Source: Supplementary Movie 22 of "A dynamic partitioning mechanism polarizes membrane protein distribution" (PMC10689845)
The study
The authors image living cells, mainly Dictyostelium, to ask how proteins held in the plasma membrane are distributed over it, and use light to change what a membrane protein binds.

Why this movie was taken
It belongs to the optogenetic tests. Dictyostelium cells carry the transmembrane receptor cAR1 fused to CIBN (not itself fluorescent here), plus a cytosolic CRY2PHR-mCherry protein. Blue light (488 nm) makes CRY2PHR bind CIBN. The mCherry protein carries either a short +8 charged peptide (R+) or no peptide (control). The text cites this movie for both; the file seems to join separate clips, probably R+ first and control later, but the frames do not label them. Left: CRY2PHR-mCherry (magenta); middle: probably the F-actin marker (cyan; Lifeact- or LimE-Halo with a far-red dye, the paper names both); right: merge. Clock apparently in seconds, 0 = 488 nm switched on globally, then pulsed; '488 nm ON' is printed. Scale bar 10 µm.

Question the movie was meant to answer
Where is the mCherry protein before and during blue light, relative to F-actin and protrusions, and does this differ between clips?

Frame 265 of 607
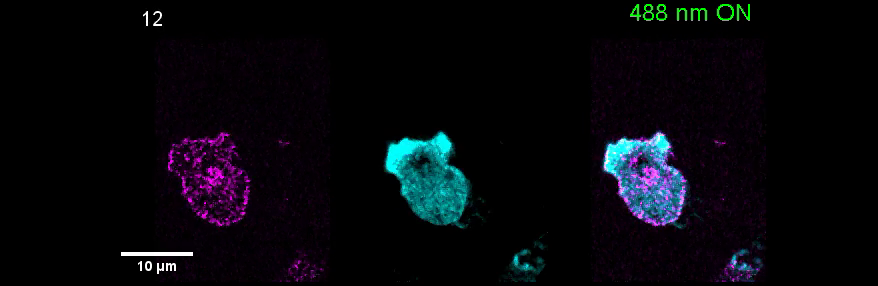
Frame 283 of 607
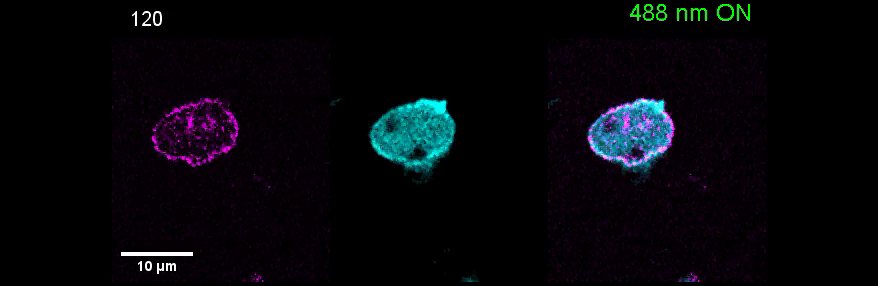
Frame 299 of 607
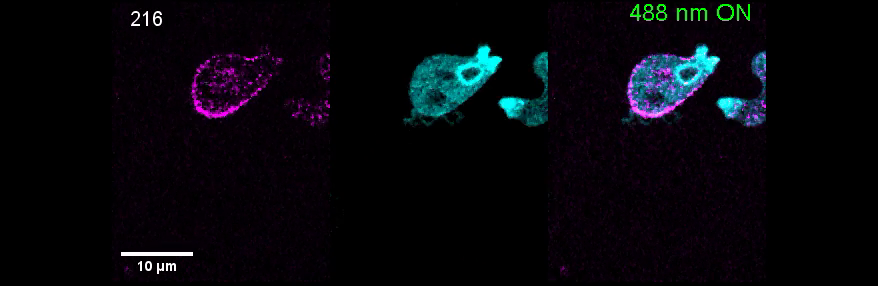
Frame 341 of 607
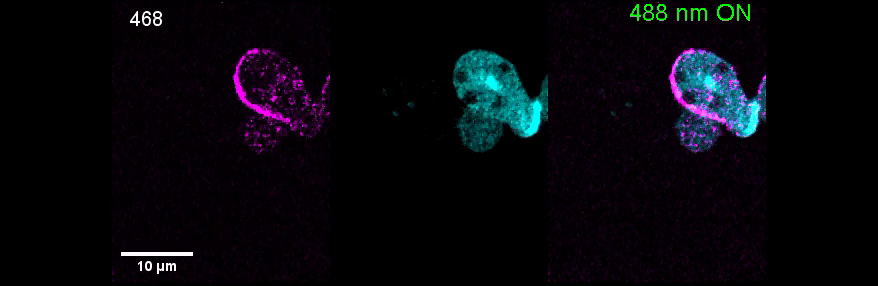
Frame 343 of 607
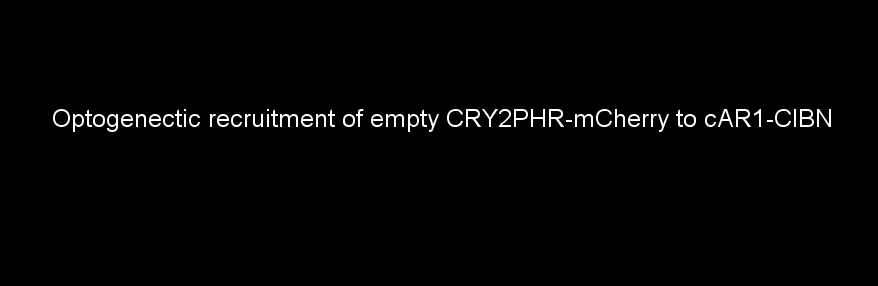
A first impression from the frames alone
Probable macropinosome forms from membrane depleted of the charge-coupled receptor. Frames: the F-actin ring around a dark lumen at 216 s carries little CRY2PHR-mCherry, while both lips of the control cup at 708 s are lined by the empty complex. Notes: a bare vacuole follows at about the same place. Inference: back-state affinity could spare a membrane protein from bulk uptake at macropinocytic cups and so alter surface turnover, a consequence separate from front-back polarity. There is one clear example of each kind, and closure was not shown.

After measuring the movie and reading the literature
Actin-ringed vacuole shows little receptor-linked signal, once
In one amoeba, one actin cup appears to close into a vacuole with no more of a light-recruited, positively charged receptor partner around it than in the cell interior; whether this spares the receptor from uptake was not tested, and weak signal near the vacuole afterwards speaks against lasting sparing.

The test that matters most could not be run: nothing here shows whether a closed control macropinosome carries the empty complex, and no fluid dye or volume proves closure. What follows is one event in one R+ cell, beside one control cup that was not seen to close.

In that R+ cell a two-lipped F-actin cup is open at 192 s, almost closed at 204 s, a complete actin ring around a dark lumen at 216 s, and a bare vacuole at about the same place from 228 s. The order fits a closing macropinosome; closure is inferred.

The ring carries little CRY2PHR-mCherry. Away from the cell edge it averaged 35 counts at 216 s, against 39±10 for the same shape placed at random in the cytosol. The high-actin zone was 0.47 of the low-actin edge, against 1.05 in the control cup at 708 s. Depletion is not complete: two of eight ring sectors were near 68, and a few high-actin edge pixels at 180 and 204 s were brighter than the low-actin edge (91-93 against 62-63). Across frames the medians were 0.49 and 0.75 in the two R+ clips and 0.94 in the control, and the second R+ clip overlaps the control.

The idea that the receptor is spared from uptake is untested and not favoured. After the actin was lost, the ring around the vacuole read 58 against 35±11 at 228 s and 50 against 30±5.5 at 240 s. That signal is itself uncertain: at 228 s it lies in surface-facing sectors, and other holes in the cell have rims at some times and not at others. Gain of label, spill from the surface and a neighbouring organelle all remain possible.

The paper reports the main phenomenon, exclusion of the R+ complex from F-actin protrusions and not of the empty complex, and shows these same cells in Supplementary Fig. 14. Supplementary Fig. 3 shows PKBR1 and Gβγ low on F-actin cups, and its schematics place macropinosomes with the front state. I found no passage on the complex after closure. No other paper was opened; abstracts alone were read, so novelty is limited to what that search reached.

I judge this one example of the paper's known partitioning, seen at a probable macropinocytic cup. Dextran with volume imaging of closed R+ and empty macropinosomes, before and after actin loss, would decide it.

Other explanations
1. Detection limit: a low but real density at the ring is lost in noise (about 0.5, compatible with the best reading). For: null SD 9-10 on means near 35; ring sectors range 14-69. Against: control cup lips are easily seen at 129, but those are in another clip with another display scaling.
2. Actin fold or tangential cut, not a closed vesicle (about 0.25). For: one plane, no dye. Against: the dark lumen persists after the actin is gone.
3. Later rim signal is spill from the nearby surface or another organelle, and the vacuole stays dim (about 0.5). For: at 228 s only surface-facing sectors are high; other holes have rims too. Against: far-from-edge ring above all 297 null rings at 240 s.
4. The bare vacuole is a pre-existing or contractile one (about 0.15). For: other holes are present and the frames used are 12 s apart. Against: same position as the ring lumen.
5. Folding of two membranes brightens control lips. For: geometry. Against: R+ lips fold too, yet are dimmer; the size of the effect was not measured.

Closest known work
Nearest paper opened: PMC10689845 (source). Same: engineered cAR1 complex leaves F-actin protrusions, uncharged control stays, endogenous back proteins low on cups. Left as new: only the following of this complex through one ring-to-vacuole sequence.
No other paper was opened. From abstracts only: PMC5154761, cups form around PIP3/Ras/Rac patches; PMC7614961, cup formation and closure around PIP3 domains; PMC6203803, PTEN and PIP3 exclude each other. None of these abstracts mentions a charge-tethered receptor, but their full text could. Absence from print is therefore not established.

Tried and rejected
First hole detection caught part of the ring lumen and let in surface pixels; replaced by a lumen outline excluding edge pixels. A 30-degree edge profile failed. Left and middle panels match the merge with zero shift; optical misregistration between colours was not tested. Movies 12 and 13 gave no cups. Every second frame was available. Missing tests (dye, volumes, closed control macropinosome) could not be run on these data.

